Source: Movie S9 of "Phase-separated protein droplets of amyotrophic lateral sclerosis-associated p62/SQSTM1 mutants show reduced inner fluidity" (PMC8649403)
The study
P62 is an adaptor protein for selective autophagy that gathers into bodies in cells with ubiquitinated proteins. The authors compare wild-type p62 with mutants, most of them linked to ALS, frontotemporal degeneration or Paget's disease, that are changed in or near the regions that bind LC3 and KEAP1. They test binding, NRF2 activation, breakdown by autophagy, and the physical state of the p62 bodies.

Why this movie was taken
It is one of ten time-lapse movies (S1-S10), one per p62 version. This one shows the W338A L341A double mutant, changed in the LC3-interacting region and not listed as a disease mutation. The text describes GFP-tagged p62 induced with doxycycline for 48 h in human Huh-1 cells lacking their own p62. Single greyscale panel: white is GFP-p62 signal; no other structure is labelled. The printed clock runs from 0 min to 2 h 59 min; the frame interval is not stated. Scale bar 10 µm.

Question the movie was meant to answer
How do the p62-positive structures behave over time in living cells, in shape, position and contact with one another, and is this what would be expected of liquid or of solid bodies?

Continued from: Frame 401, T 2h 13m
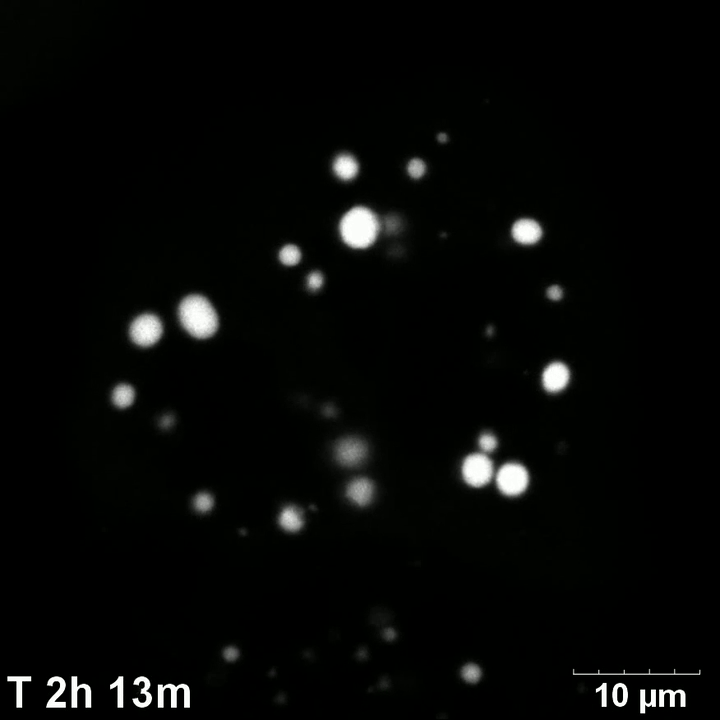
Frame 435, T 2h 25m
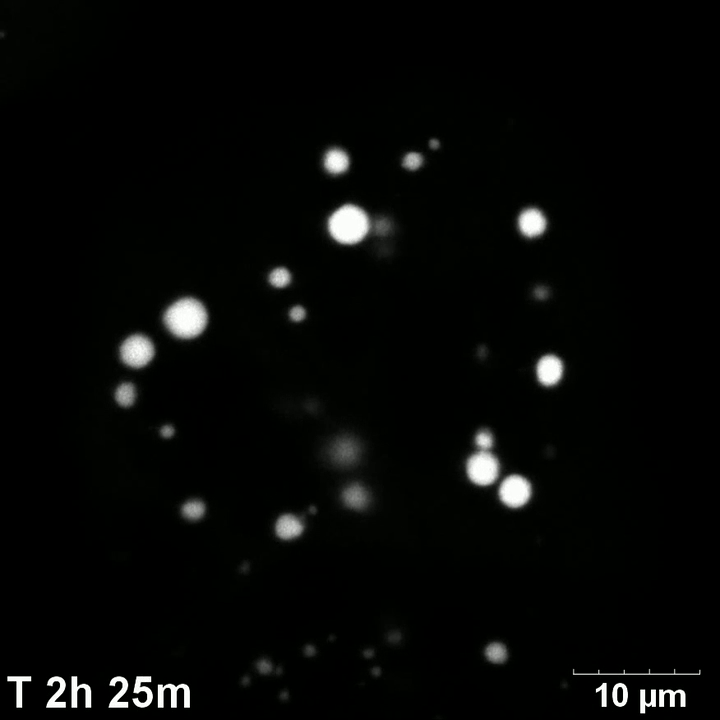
The mutant p62 completes its fusion in this interval. The joined left-flank body, still oval at 2 h 13 min, has only a slight elongation by 2 h 18 min and is nearly round from about 2 h 20 min, at roughly 3.4 µm across. It shortens and also widens. That fits p62 flowing as its contacts exchange under surface tension, whereas turning an elongated body end-on would shorten it without widening it. From contact at about 2 h 3 min, the process took some 17 minutes, as for a viscous liquid.

The outer neighbour comes within about 1 µm by 2 h 16 min, then swings below the product without merging. The upper right body also recovers a round outline, consistent with release from a squeeze, or with a turn. Two small bodies drift 2–3 µm from near the largest, come closest at about 2 h 20 min, approach again at 2 h 23 min and then part, so nearness still does not ensure fusion. The lower right trio stays distinct. The pair below the nuclear area dims and blurs, suggesting movement in depth rather than breakdown.

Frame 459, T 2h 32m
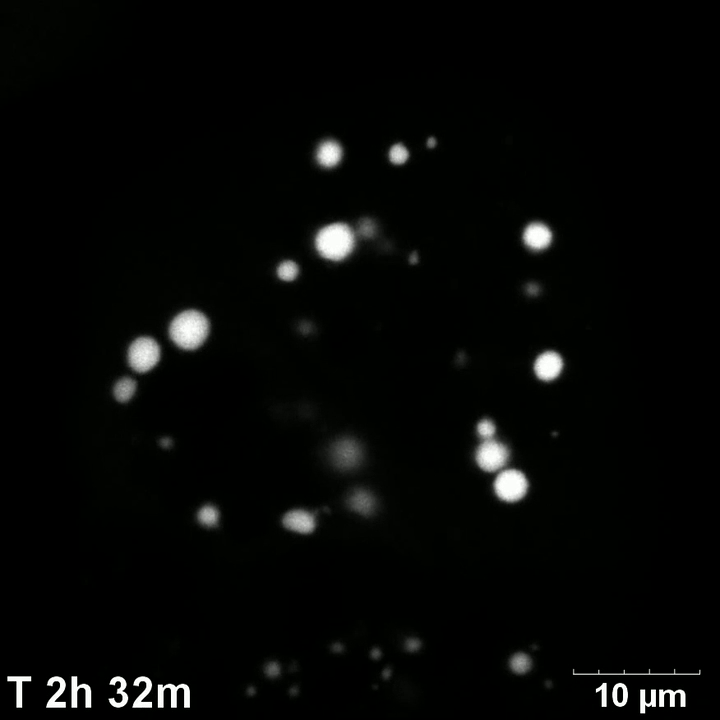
The p62 bodies remain deformable, but no new fusion completes. Near the lower edge of the nuclear area, the body that took up its blurred companion earlier begins lengthening by about 2 h 27 min and is now a distinct oval, roughly 2.4 by 1.7 µm. The tiny body beside it stays separate, so an unlabelled organelle or cytoskeletal force probably stretches it; turning, or an uneven composite left by the merger, is also possible. The mid right-flank body instead goes from oval to nearly round, as surface tension would allow once a squeeze eases.

The left-flank fusion product stays round, supporting completed coalescence. Its outer neighbour stays more than 1 µm away and becomes slightly oval without touching it, and the small outermost body of that flank lengthens too. Several neighbours stretching together suggests shared pressure along that side of the cell rather than a change in one body. The lower right trio tightens into a straighter chain with outlines still distinct, so close packing still does not ensure fusion.

A small irregular speck appears near the largest body at about 2 h 30–31 min, perhaps carried into focus by rapid transport. A small body below the largest blurs and dims, suggesting movement in depth rather than breakdown.

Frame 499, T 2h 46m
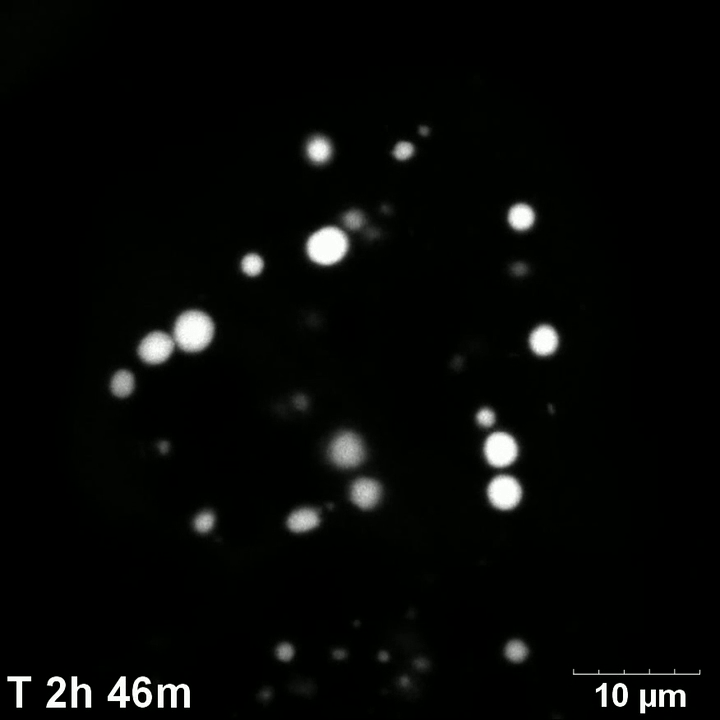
The p62 bodies again meet and part without merging, and new contact next to the left-flank fusion product shows how selective fusion is. Its outer neighbour closes a gap of about 1 µm by roughly 2 h 37 min, yet both outlines remain at 2 h 46 min. The earlier fusing pair had a bright neck within about three minutes, so a thin unlabelled barrier or depth offset probably keeps p62 apart here; delayed fusion remains possible. The neighbour stays oval, about 1.2 times longer than wide, and the small outermost body reaches nearly 1.4 times before easing to about 1.2. That flank is probably being squeezed or stretched as a whole.

The lower right chain loosens after about 2 h 42 min: the lowest body swings beneath the middle one and a clear gap opens, with both still round. p62 therefore neither glued nor bridged them. A small body nearly reaches the largest at about 2 h 35 min, then retreats some 3 µm.

The oval below the nuclear area changes tilt and stays elongated after some 19 minutes, its length-to-width ratio wavering between 1.3 and 1.5. Continued squeezing could hold it, but a locally stiffer or composite body is also possible. The blurred pair beside it brightens and sharpens, supporting defocus over breakdown.

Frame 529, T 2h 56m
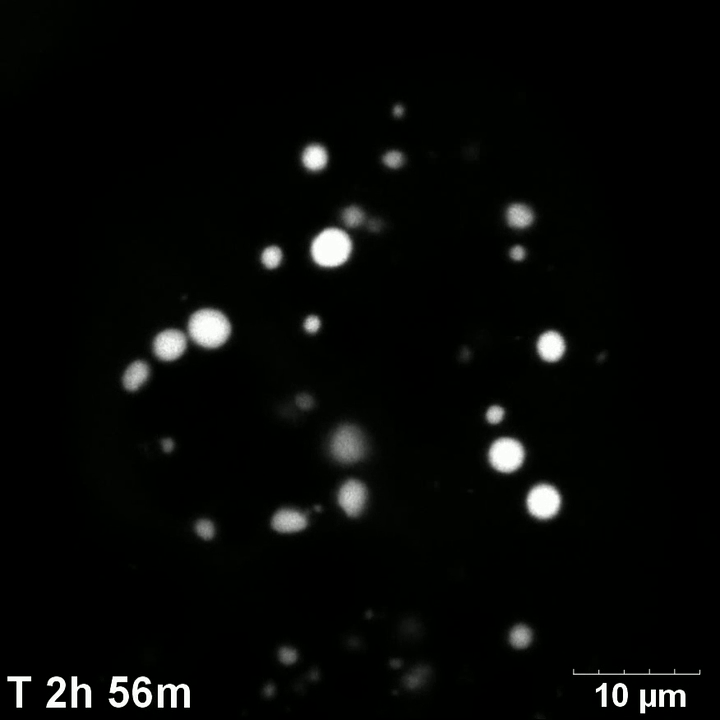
The p62 bodies stay mobile and deformable, and none fuse. In the lower right chain, the lowest body swings outward around the middle one, moving away mainly after 2 h 53 min to a gap of nearly 2 µm. Both stay round with no p62 bridge, so long closeness had neither glued nor joined them; movement of unlabelled surroundings probably separated them.

On the left flank, the fusion product and its outer neighbour travel together by over 1 µm yet remain distinct after some 19 minutes, strengthening the case for a barrier or depth offset over delayed fusion. The small outermost body stretches along the flank to about 1.5 times longer than wide.

Below the nuclear area, the lower body of the pair becomes an upright oval by about 2 h 51 min without p62 contact, probably squeezed, or turning. The neighbouring oval relaxes partly, from a length-to-width ratio of about 1.4 to 1.2 between 2 h 48 and 2 h 52 min, then stretches again to about 1.5. A shape that eases and returns suggests changing pressure on soft p62 more than a rigid body, though turning could look similar.

A small body below the largest sharpens abruptly by 2 h 54 min where a faint trace already lay, which suggests entry into focus, not new condensation.

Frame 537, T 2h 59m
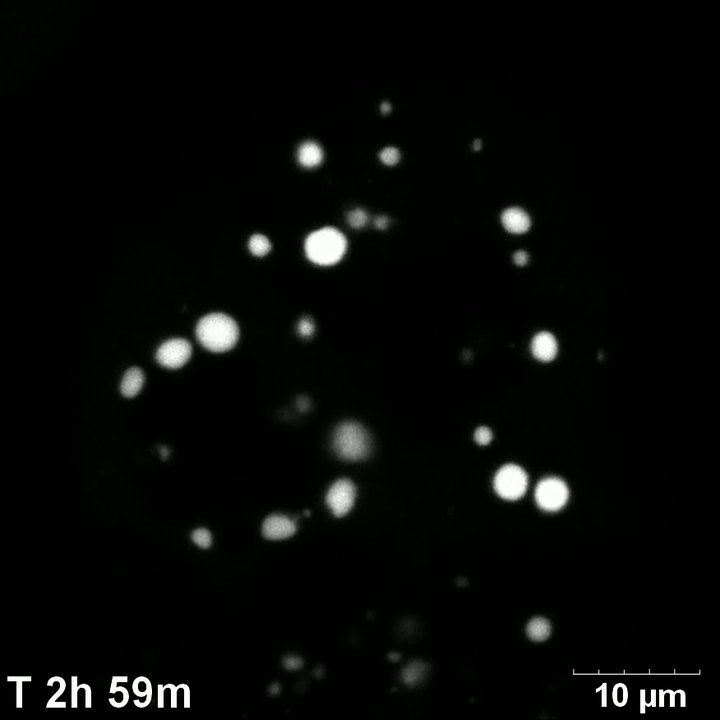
The p62 bodies end the recording still mobile and liquid-like, again parting and regrouping without fusing. In the lower right chain, the middle body leaves its small upper neighbour and moves about 2 µm toward the lowest one, mostly in the last minute, cutting that gap from nearly 2 µm to about 0.6 µm. Flow or pushing by unlabelled structures probably carries it.

On the left flank, a clearer gap opens between the fusion product and its outer neighbour after some 20 minutes together, which argues against delayed fusion and p62 adhesion. The neighbour becomes more oval, probably squeezed or turning. Below the nuclear area, two bodies stay uneven, one tapered and one with a small point toward a nearby speck. The second eased partly minutes earlier before stretching again, so pulling or squeezing by its surroundings is likelier than a fixed rigid shape, though some local stiffness remains possible.

Overall, early, middle and late fusions followed by rounding fit viscous liquid p62. No body is clearly broken down, but three hours in one plane cannot show that clearance is blocked.

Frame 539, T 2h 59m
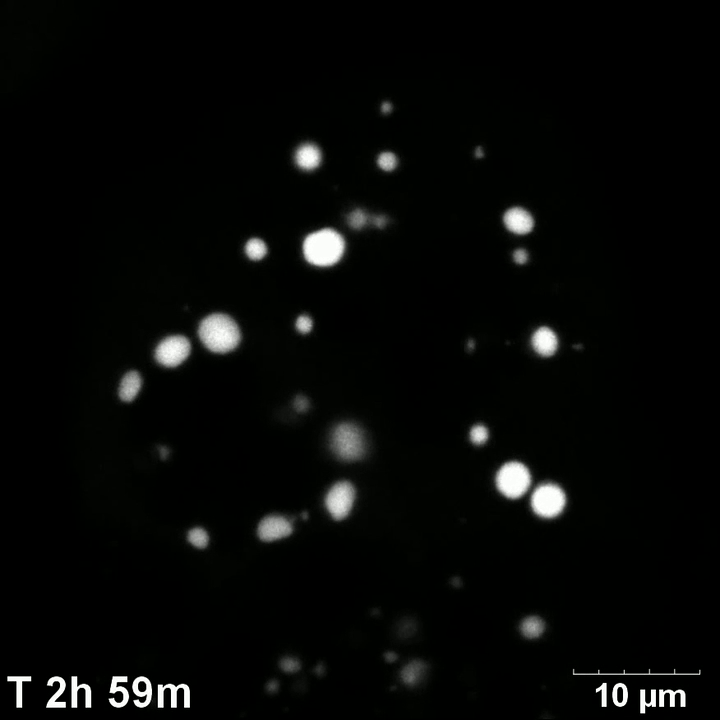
The p62 bodies only shift within this last minute, and none fuse or visibly break down. In the lower right chain, the lowest body swings about 0.6 µm around the middle one and the gap narrows slightly, but a thin dark gap remains and both stay round. Their renewed approach is too brief to test whether they can coalesce.

On the left flank, the outermost small oval body moves about 0.4 µm away from its neighbour, and the fusion product keeps its gap, so neither shows adhesion. Below the nuclear area, the tapered body and its nearby speck move together by about 0.3 µm. They may be linked, but another small body nearby moves similarly, so shared cytoplasmic motion is enough to explain it.

A faint speck outside the mid right-flank body lies nearly 2 µm closer to it, perhaps through rapid transport, though another speck entering focus would look the same. The conclusion of viscous, mobile p62 bodies stands.

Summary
P62 molecules link through PB1 contacts and ubiquitinated cargo, condensing into bodies. From other work, the LC3-interacting region then couples these to autophagosome membranes; W338A L341A leaves condensation intact but nearly abolishes binding to membranes carrying LC3-family proteins (PMC7782522). Here the cell starts with roughly two dozen mostly round bodies. Between 0 and 16 min, a small body merges into the largest, and two members of a touching trio fuse. For the next hour and a half, bodies drift, squeeze, recover their outlines, meet and part. At about 1 h 44 min a small left-flank body buds onto a larger one and is absorbed by 1 h 48 min. That larger body meets another at about 2 h 3 min; they share a filled neck by 2 h 10 min and are one nearly round body by about 2 h 20 min. A blurred companion probably also merges with a body at the lower edge of the nuclear area by 2 h 13 min. Other pairs stay close for 20 minutes to over two hours without fusing. Several bodies are oval at the end. No body is clearly broken down, and most fading fits movement out of focus.

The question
The p62-positive bodies move by micrometres, change shape, and sometimes fuse and round up, as expected of viscous liquids rather than rigid aggregates. The best evidence is the left-flank pair: separate at 1 h 52 min, necked at 2 h 6 min, a smooth oval at 2 h 13 min, and round at 2 h 32 min. The early fusions (0–16 min) and the shrinking bud (1 h 44–1 h 48 min) agree. The answer is clear for the bodies that fuse but partial for the whole population, because most contacts end without fusion and one focal plane cannot prove true contact. Companion movies add context, with one field or one body each. In the wild-type field (S1), bright bodies fall from about 17 to 5 over three hours with repeated visible fusions, against 24 to 22 here. After bleaching, the dark centre of a mutant body (S19) half refills in about 3.5 min, against under 2 min for wild type (S11). So this mutant's p62 still exchanges inside the body, but perhaps more slowly. Earlier work called wild-type bodies in Huh-1 cells low-liquidity gels that occasionally fuse (PMC7782522), so "viscous liquid" here includes soft gels.

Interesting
Fusion is selective. Two large lower right bodies stay within about 1 µm of each other for most of the time from 25 min to 2 h 46 min, often touching, yet never join, while other pairs neck within minutes. An unlabelled membrane, surface coat or depth offset could separate them. I am fairly sure of the selectivity, not its cause. Fast 3D imaging with ER and autophagic membrane markers would test it.

Bodies deform without a p62 partner, and about seven are clearly oval at 2 h 59 min against none at 0 min. One late oval relaxed partly and stretched again, so organelles or cytoskeleton squeezing soft p62 seems likelier than stiffening, which remains possible. FRAP of round and oval bodies, plus actin or microtubule disruption, could separate these ideas.

Several left-flank and lower bodies grow and brighten steadily, some from about 1.1–1.4 µm to 1.5–1.9 µm with no fusion seen, while most right-flank bodies keep their size. Continued p62 supply with poor clearance could do this, but so could that flank moving into focus; my confidence is low. Z-stacks with unsaturated signal would decide. Small bodies also gather near the lower edge of the field, absent at 0 min and numerous by 2 h 32 min, probably from a neighbouring cell or a focus change.

